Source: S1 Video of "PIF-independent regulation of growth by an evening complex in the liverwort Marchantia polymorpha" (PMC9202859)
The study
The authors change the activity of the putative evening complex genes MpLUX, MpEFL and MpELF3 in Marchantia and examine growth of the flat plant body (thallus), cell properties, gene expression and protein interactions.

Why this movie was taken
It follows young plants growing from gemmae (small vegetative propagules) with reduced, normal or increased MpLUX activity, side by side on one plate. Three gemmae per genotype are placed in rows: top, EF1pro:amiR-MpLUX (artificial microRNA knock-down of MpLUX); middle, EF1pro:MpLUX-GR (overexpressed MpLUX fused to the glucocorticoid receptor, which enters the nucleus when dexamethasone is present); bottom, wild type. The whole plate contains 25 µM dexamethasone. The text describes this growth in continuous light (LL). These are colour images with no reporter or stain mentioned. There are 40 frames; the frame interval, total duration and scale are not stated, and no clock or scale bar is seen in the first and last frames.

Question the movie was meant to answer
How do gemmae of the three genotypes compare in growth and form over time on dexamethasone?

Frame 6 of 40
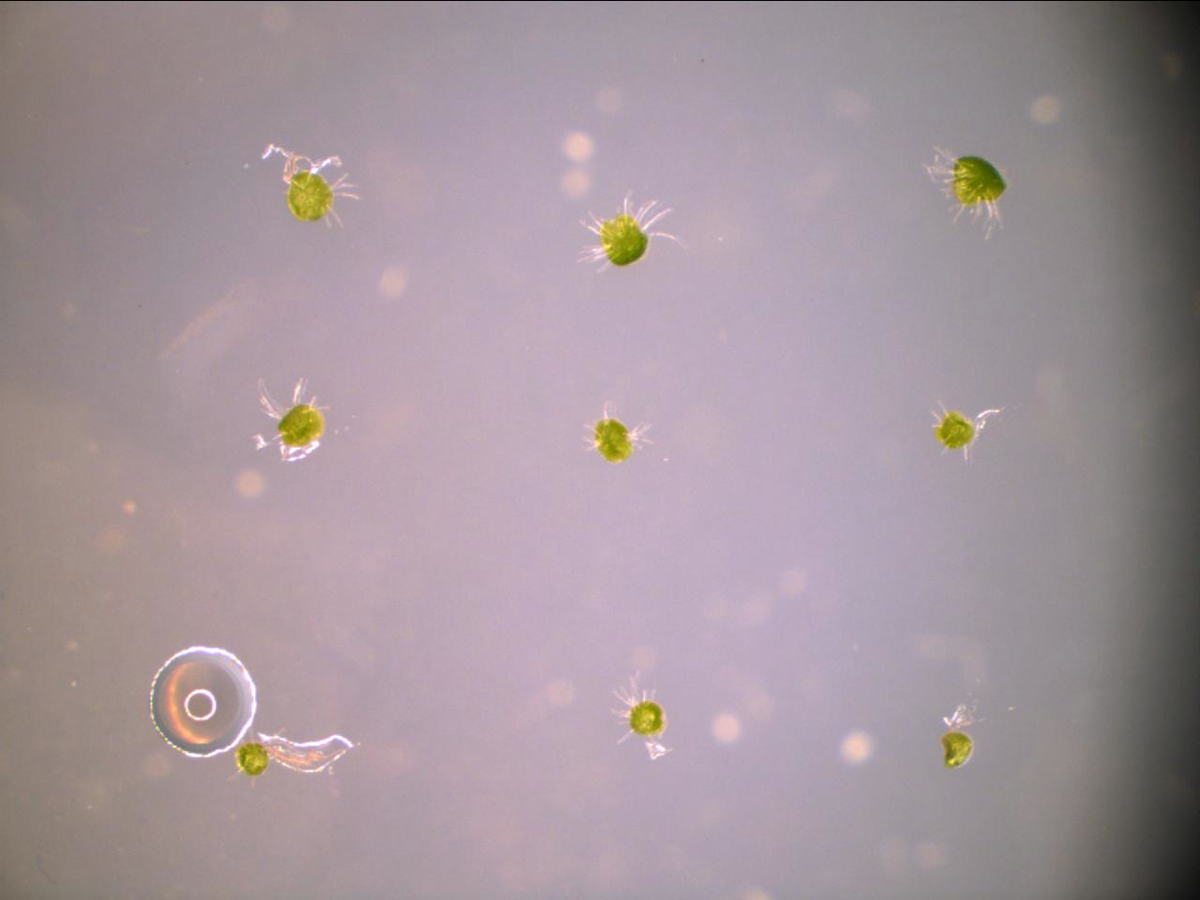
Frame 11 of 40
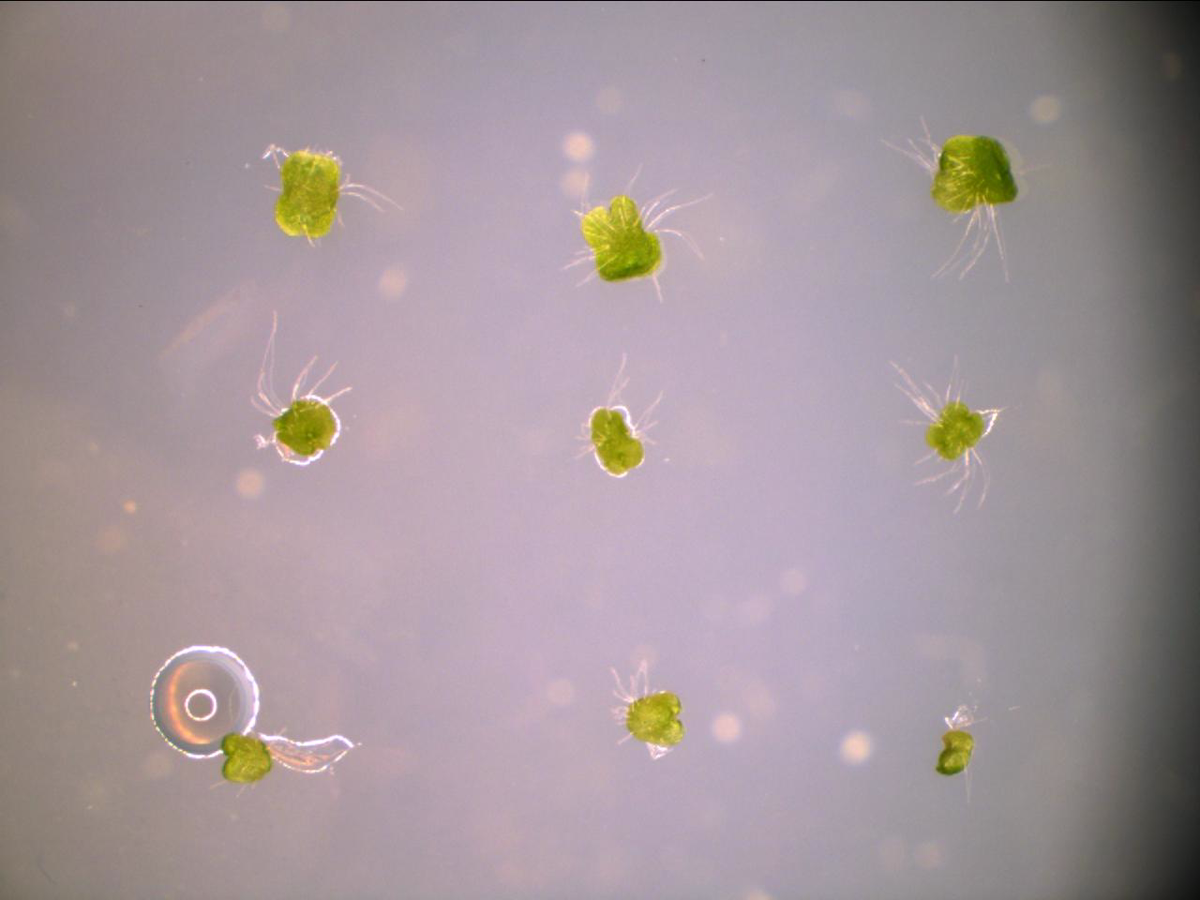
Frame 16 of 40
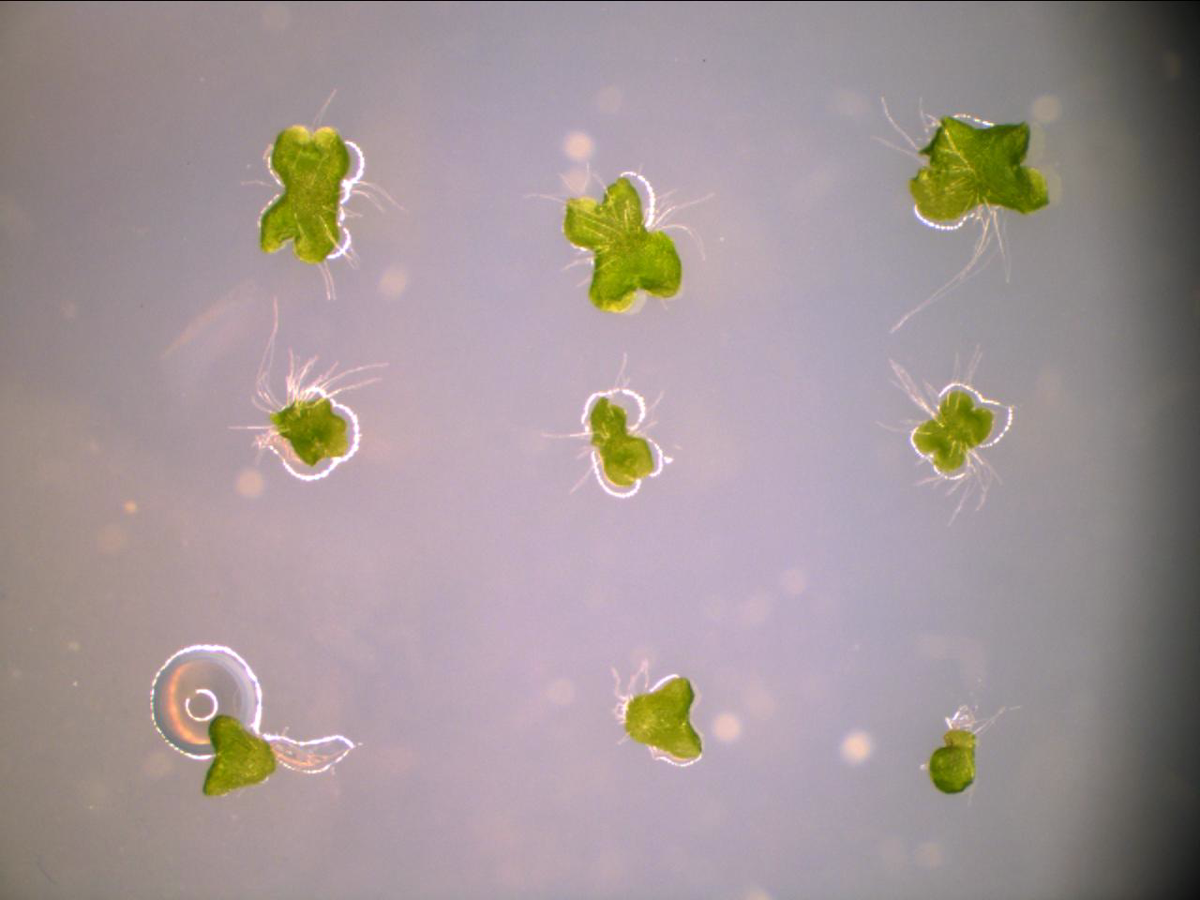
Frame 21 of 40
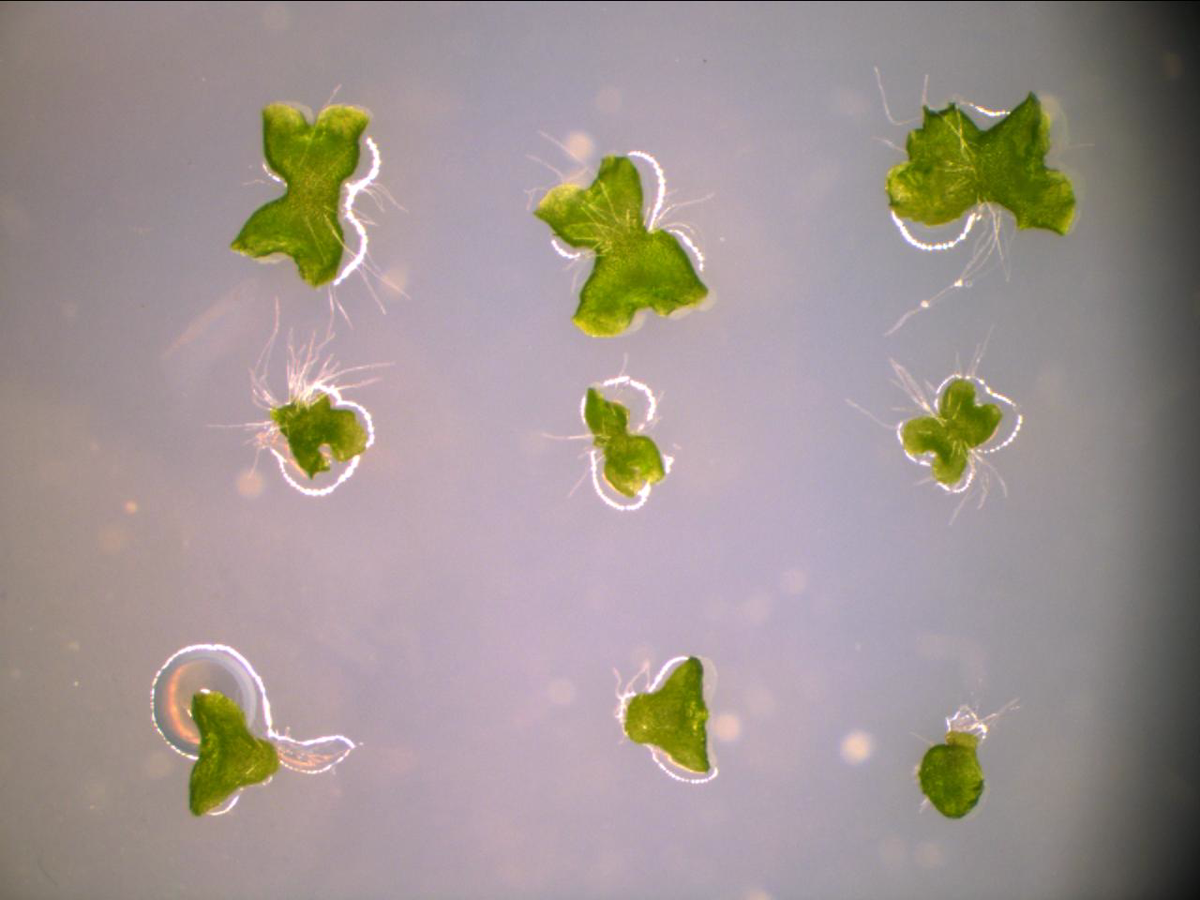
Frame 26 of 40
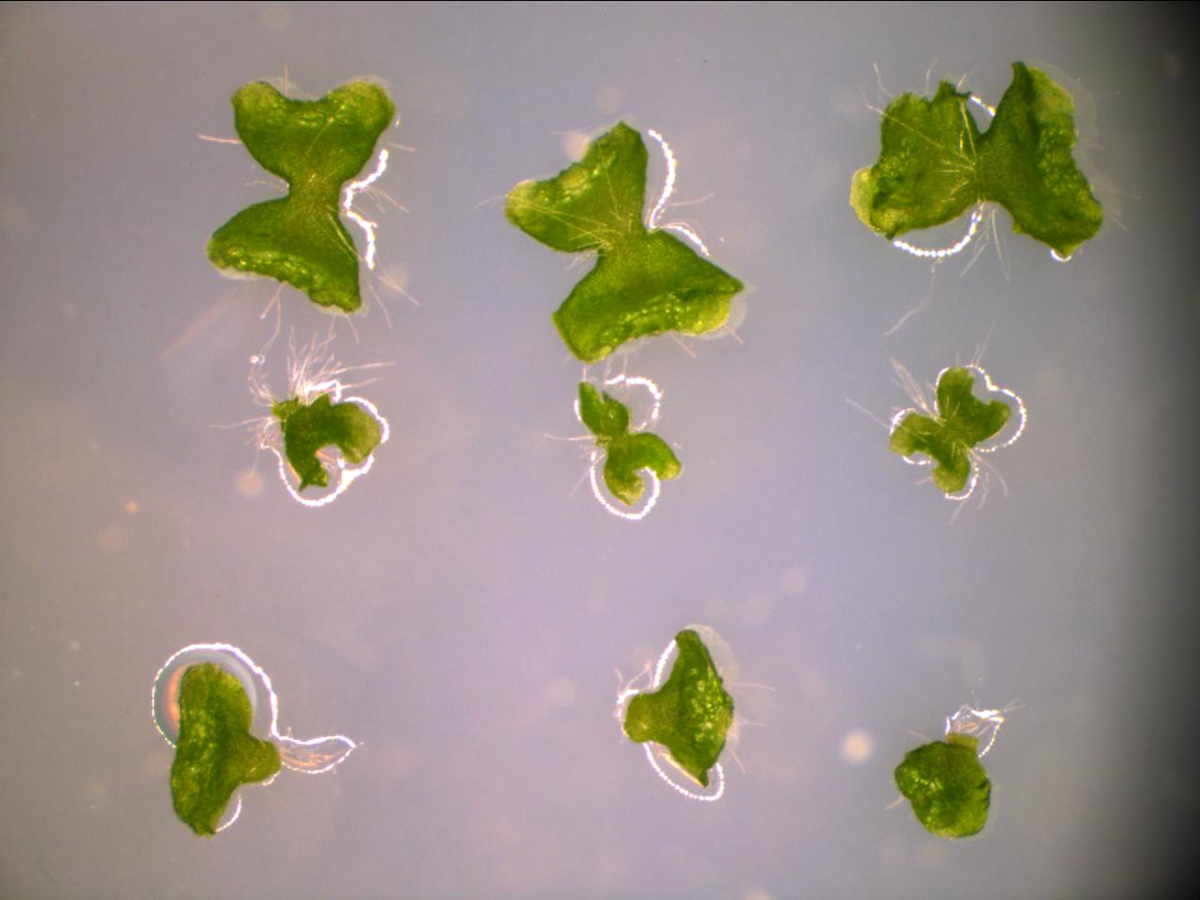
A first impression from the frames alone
High MpLUX strongly limits thallus enlargement but leaves rhizoid outgrowth vigorous. Frames show MpLUX-GR plants putting out many long rhizoids from about frames 5-6, only slightly after wild type, while their bodies enlarge little. Late in the movie the right plant still sends out new rhizoids from its lower margin while its body lengthens only about 5%. Rhizoids are single tip-growing cells (established knowledge), whereas thallus growth needs notch meristem division and diffuse expansion. Inference: MpLUX-GR may act mainly on meristem output or diffuse expansion rather than on general vigour or tip growth. This argues against simple sickness, though precursors already set aside in the gemma could explain the first wave.

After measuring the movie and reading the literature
MpLUX-dwarfed liverworts still make rooting hairs
Three liverwort plants overproducing the clock protein MpLUX enlarged far less than their neighbours yet sprouted normal-looking rooting hairs (rhizoids) early on, and the one plant left uncovered grew at least four new ones late, after a long near-pause.

What cannot be tested comes first: this plate has no uninduced GR plants, no GR-only control and one usable wild type, so a specific effect of MpLUX on rhizoids cannot be measured. The rate test that could be run gave a mixed answer.

Thallus. All three GR plants match wild type in area until about frame 15, then fall behind. By frame 38 the uncovered right plant has grown 19-fold, wild types 55- to 92-fold. Over frames 36-40 it gains 4% in length but 17% in area, so growth is slow rather than stopped.

First rhizoid wave. All three GR plants sprout rhizoids at frames 5-6, one or two frames after the middle wild type and two or three after the earliest knock-down plants. By frame 10 they reach 54-62 px beyond the body, knock-down 49-55 and the middle wild type 40. They are not reduced in step with the later dwarfing, but the thallus has hardly diverged by then and precursors already present in the gemma explain this wave.

Middle. On the right GR plant old tips hardly move from about frame 16 to 31 and few rhizoids are added. Wild types begin a second set near frames 26-28; this plant does so around frames 34-36. This speaks against uniformly vigorous outgrowth.

Late wave. Three nearby rhizoids belong to neighbours. At least four are rooted on the right GR plant. One extends 41, 32, then 20 px per frame, two manage 9-15, against 22-40 for two wild-type rhizoids. The other two GR plants are too overgrown to judge, so the count is one of three.

Explanation. The paper reports the dwarfing and its basis: division in the notch stays high by EdU, while new cells fail to expand or differentiate into a sheet. That counts against the 'less division' half of the reader's inference and supports the expansion half. That abnormal tissue can still make some rhizoids is my inference. The text is silent on this, though Fig 7C,D show rhizoids on induced plants.

Standing. The nearest result is auxin-treated sporelings, callus-like with many rhizoids; auxin-arrested gemmalings are similar. Induced MpGCAM1 clumps have few rhizoids, and MpNEK1 suppresses both. What remains new is a rhizoid time course on MpLUX-GR plants: a modest case of a known dissociation.

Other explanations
1. Gemma-set precursors explain it all. Very likely for the first wave: precursors in gemmae and rapid rhizoid emergence at germination are described, and the near-pause after it fits. Does not easily explain margin rhizoids at frames 36-40. About 22% as a complete explanation.
2. General sickness. Against: greening, area and rhizoids continue and EdU is high. For: slow late tips. About 5%.
3. Late rhizoids belong to neighbours. True for three, false for at least four. About 3% for all.
4. Projected area understates GR growth, because plants thicken and curl (Fig 7K). Certainly contributes; growth is redirected as well as reduced.
5. Wild type is a poor comparator: its bottom-row plants grow one-sidedly, one by a droplet, one misshapen. So 'more than wild type' cannot be claimed.
6. Raised auxin output. Resembles auxin treatment, but the paper links raised auxin and auxin-related expression to LOSS of MpLUX. About 5%, untested.

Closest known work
Nearest, PMC10952768 (passages opened): auxin-treated sporelings stall meristem formation but not division, giving callus-like bodies with many rhizoids; also documents gemma rhizoid precursors. Differs: auxin, sporelings, no MpLUX.
PMC4447296 (passages opened): high NAA arrests growth with many rhizoids. Same dissociation, different cause.
PMC9729187 (passages opened): MpGCAM1-GR on dex inhibits thallus growth and makes cell clumps and FEW rhizoids. Similar dwarf, opposite rhizoid result.
PMC12125575 (passages opened): MpNEK1 induction suppresses both thallus and rhizoids.
PMC9202859 (source, opened): thallus half reported, rhizoids only pictured.
Searches found no other report on MpLUX and rhizoids. Left as new: only the time course of rhizoids on MpLUX-GR plants.

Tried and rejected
Automated reach for WT left and right: rejected (droplet, debris). More or longer rhizoids than wild type: rejected, one usable wild type and amiR reaches almost as far. My own first view that GR onset is not later than wild type: withdrawn after the frame 3-6 check. Continuous vigorous outgrowth through frames 6-40: rejected, near-pause at frames 16-31 on GR right. All late rhizoids GR-derived: rejected. Late wave on GR left and middle: cannot be assigned. Reduced division as cause: contradicted by the paper's EdU data.

